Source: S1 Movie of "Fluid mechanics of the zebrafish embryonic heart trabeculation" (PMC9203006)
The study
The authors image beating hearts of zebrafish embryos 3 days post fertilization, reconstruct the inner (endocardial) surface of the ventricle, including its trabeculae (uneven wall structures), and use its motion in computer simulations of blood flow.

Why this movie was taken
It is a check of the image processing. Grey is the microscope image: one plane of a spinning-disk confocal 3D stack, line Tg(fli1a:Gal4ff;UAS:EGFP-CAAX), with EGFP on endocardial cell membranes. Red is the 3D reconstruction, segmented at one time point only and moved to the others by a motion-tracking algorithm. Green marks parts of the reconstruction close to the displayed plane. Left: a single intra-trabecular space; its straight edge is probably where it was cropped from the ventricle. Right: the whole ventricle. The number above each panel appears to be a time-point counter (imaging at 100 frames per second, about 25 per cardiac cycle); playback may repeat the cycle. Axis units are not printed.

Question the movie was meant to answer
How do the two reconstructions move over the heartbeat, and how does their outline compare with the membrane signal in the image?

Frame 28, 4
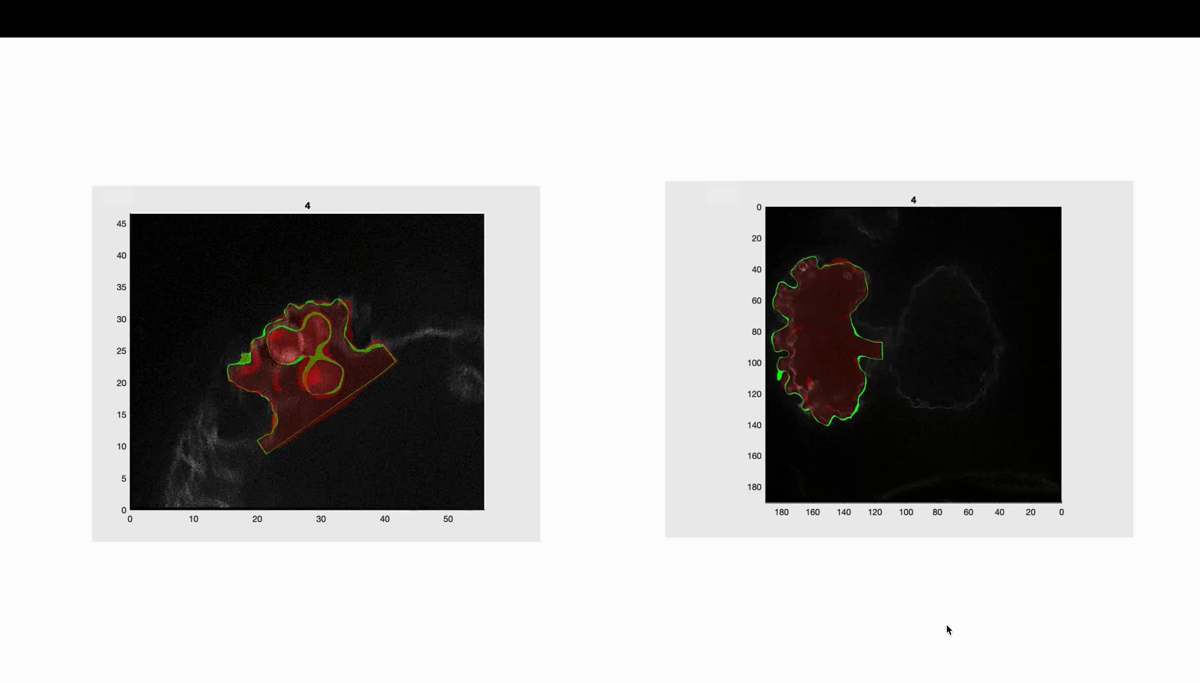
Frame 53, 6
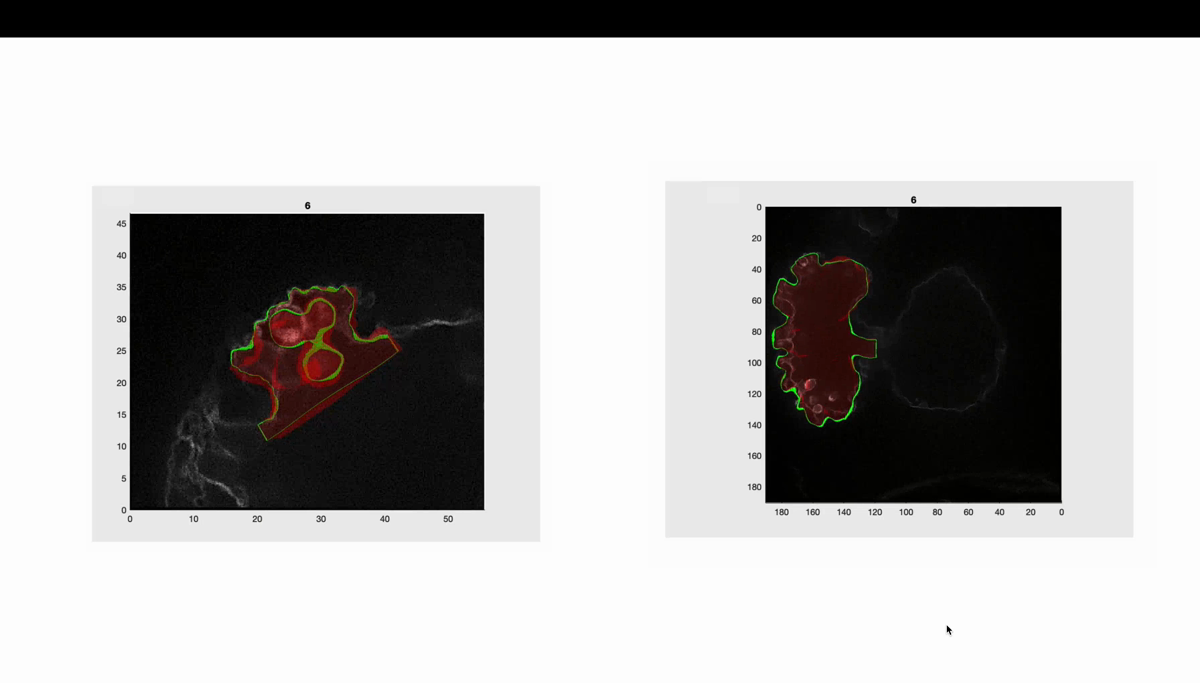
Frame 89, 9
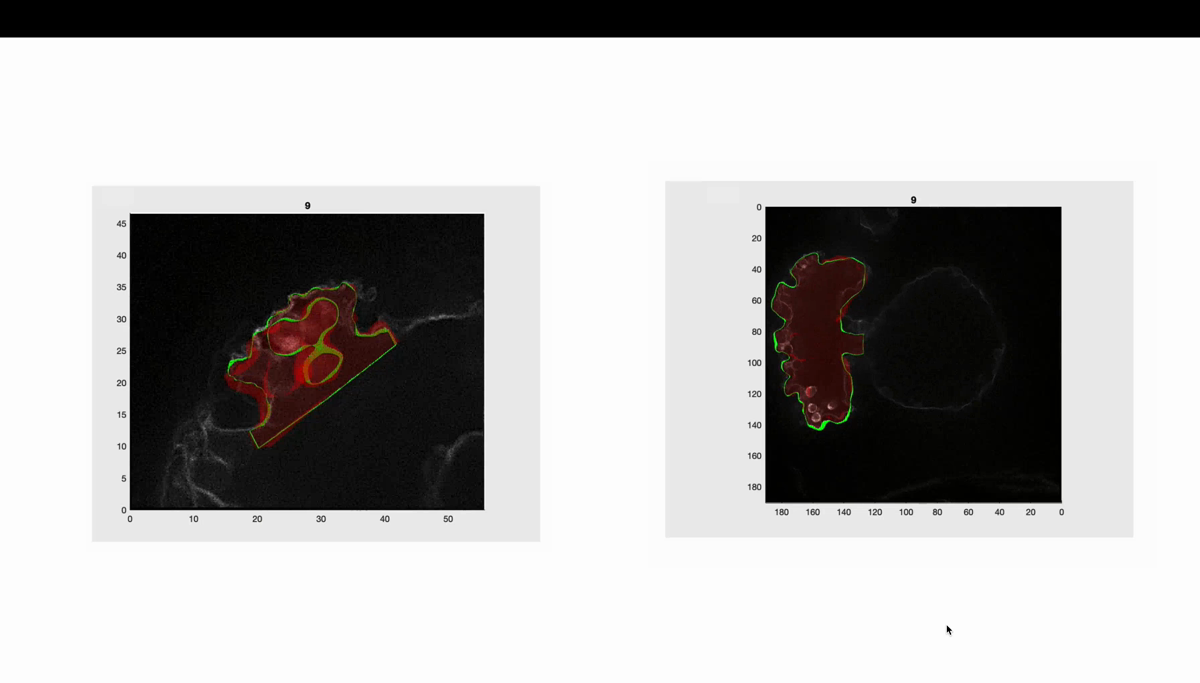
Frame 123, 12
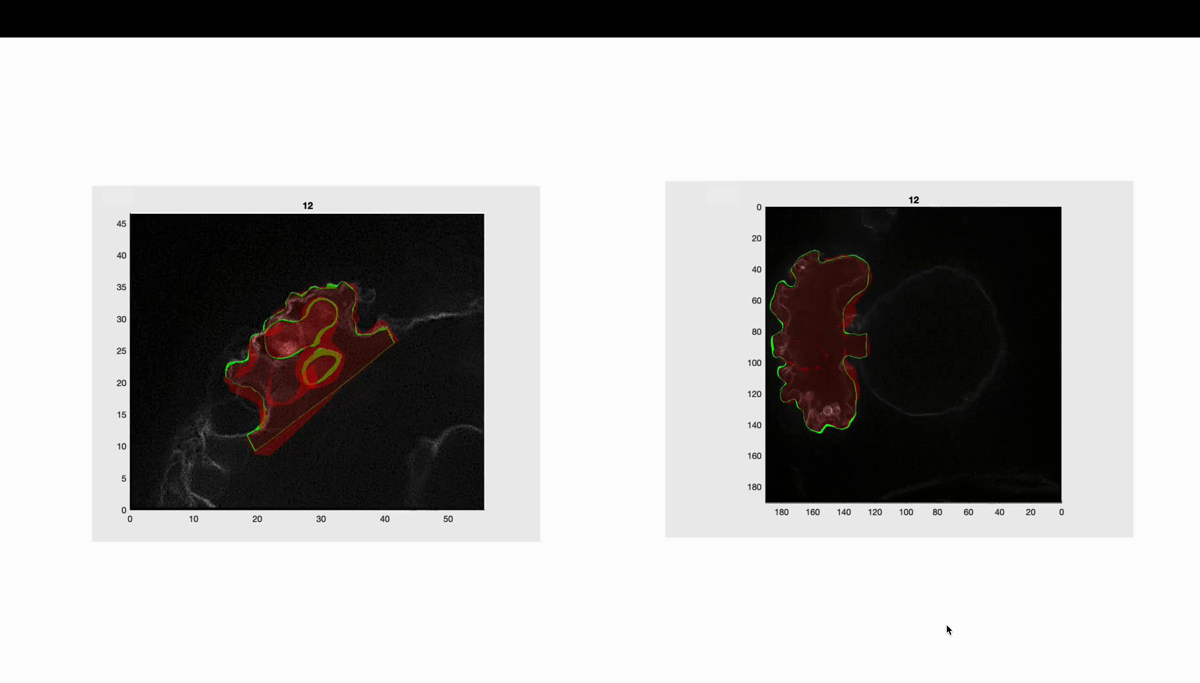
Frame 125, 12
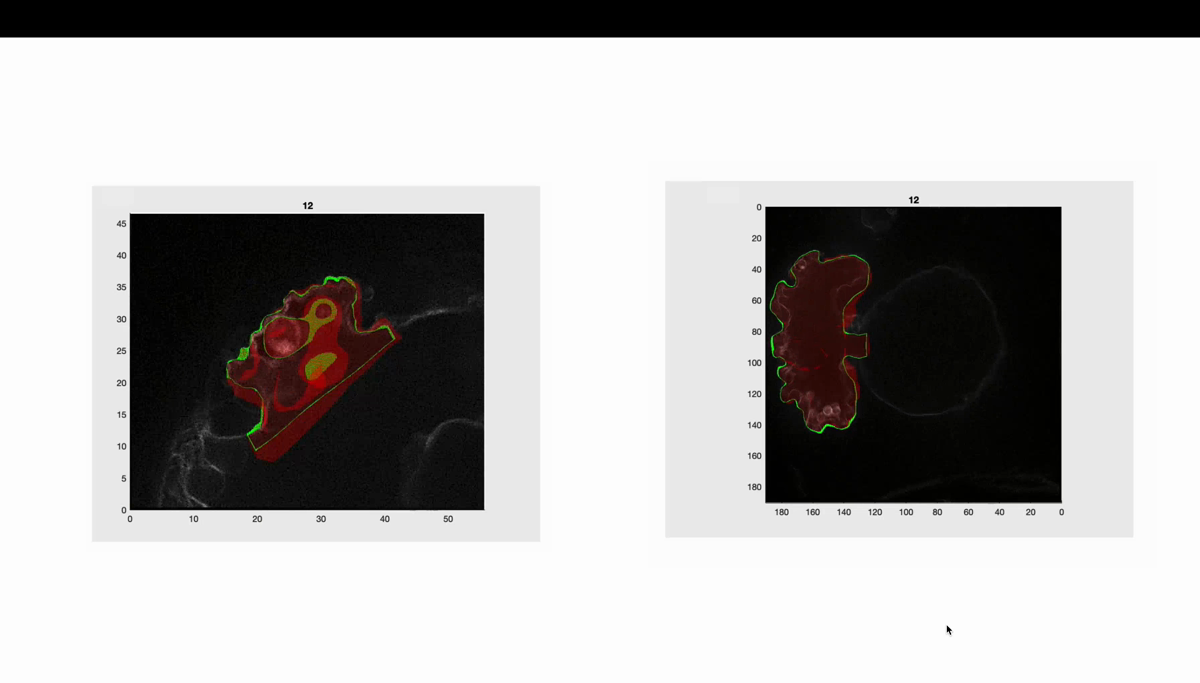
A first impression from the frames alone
The 'strut' pair in the recess may be two rounded EGFP-positive cells in contact, segmented as solid wall. Seen: the oval is filled with EGFP-CAAX signal for most of the beat, whereas the lower strut's core stays dark. It is about 6-7 µm across, like the free oval cell in the lumen. It keeps nearly this size while the recess narrows around it at time points 18-25. At time points 4-6 a bright line appears to cross the place where the oval meets the upper profile. Inference: muscle is unlabelled, so a branching strut should have a dark core with no EGFP membrane crossing it, whereas two touching labelled cells would share a bright border. If so, an object modelled as fixed wall may be a cell lodged in the recess, which would alter simulated flow there. Out-of-focus sleeve membrane could also fill the profile.

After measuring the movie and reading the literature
Heart-pocket "struts" are round cells, already reported
The round objects in one small pocket of one beating fish heart look like a cluster of three cells rather than muscle struts, and the source paper already describes such cells as possible blood-forming cells and includes them in its flow simulations.

The deciding tests, z-sections and a muscle or blood marker in this recess, are not available, so everything below concerns one recess in one embryo seen in one plane.

The reader suspected that two rounded profiles, taken as trabecular struts, are EGFP-positive cells. That is probably right, but it is the authors' own finding, and two details are wrong.

The oval holds membrane signal, brighter than its surroundings at 6 of 6 time points measured, and is about 6 axis units across. A bright line beside the upper profile peaks at 82-86 in 4 of 6 time points and is stable across 8 sampled frames. It looks like the oval's own edge.

The contrast with a dark lower strut fails. The lower core is also above its local surroundings at 6 of 6 time points, though it dims from 38 to 23. Against a simple reading, a patch of recess near the outer wall is as bright as the lower core from time point 6 and as the upper core from time point 8, so brightness alone proves nothing.

The paper's raw image decides most of it. In Fig 1D, 2 of the 3 bodies have complete, separate membrane rings with a thin dark gap; the third is a blurred disc. That fits three cells and shows no shared border. S3, from the dual-label cross, shows similar cells alone or touching; the authors mark 7 in Fig 5B, of which 5 are also gata1-positive.

The text reports spherical cells in intra-trabecular spaces, singly or in groups of two to three, moving with the wall, and hypothesises that they are haematopoietic. Fig 5C models a recess with and without a three-lobed body of such cells, which raises wall shear stress. That it is this recess is my inference. The supplement says cells were merged with the wall only where a connection was visible and otherwise modelled as stand-alone moving bodies; a reviewer had asked. "Modelled as fixed wall" is therefore unsupported, although the rule used for each body here is not stated.

A later paper describes rounded haematopoietic cells stably attached to ventricular endocardium at the same age.

Seen: three EGFP-filled bodies, two ringed. Untested: their blood identity, origin and attachment. A strut is unlikely, least firmly so for the lower body. Nothing new remains.

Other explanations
1) Endocardium-sleeved muscle strut cut across: about 5% for the two ringed bodies, about 12% for the lower one. For: a closed profile in one plane can be a strut, and out-of-focus sleeve could fill it. Against: raw complete rings with textured interiors resembling S3 cells. Needs z-sections.
2) Two cells sharing a junction, or one dividing (about 10%, within the cell reading). For: bright line at 4 of 6 time points. Against: separate rings and gap in Fig 1D.
3) Overlay or compression artefact (about 2%). Against: line stable in 8 of 8 frames; bodies present without overlay in 3 of 3 Fig 1D panels.
4) Circulating red cells lodged by chance (about 3%). Against: EGFP signal; in S3 flowing cells are magenta with little green.

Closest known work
PMC9203006 (source, opened): same recess imaged, same class of cell, same conclusion, and its flow effect modelled. Left over: only that the three bodies in S1/Fig 1 are not individually named.
PMC11366026 (opened, passages; Nat Commun 2024): rounded haematopoietic cells stably attached to ventricular endocardium by 74 hpf, most often on the outer curvature, many gata1:DsRed+, some endocardium-derived by photoconversion. Same kind, stage and place; differs in markers (cd41, Runx1) and has no recess flow model.
PMC10480477 (search abstract only, not opened): endocardial origin of macrophages; background.
Nothing is left as new.

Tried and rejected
Outline size as evidence of a stiff cell: rejected, the mesh is segmented once and carried by a smoothed motion field. Core brightness as proof of a cell: rejected, because part of the recess reads as bright. Automatic scale-bar detection in S3 failed, so no S3 diameter is claimed. The 10 um bar in Fig 1E looks long relative to the movie axes; not pursued. Three searches found nothing closer.

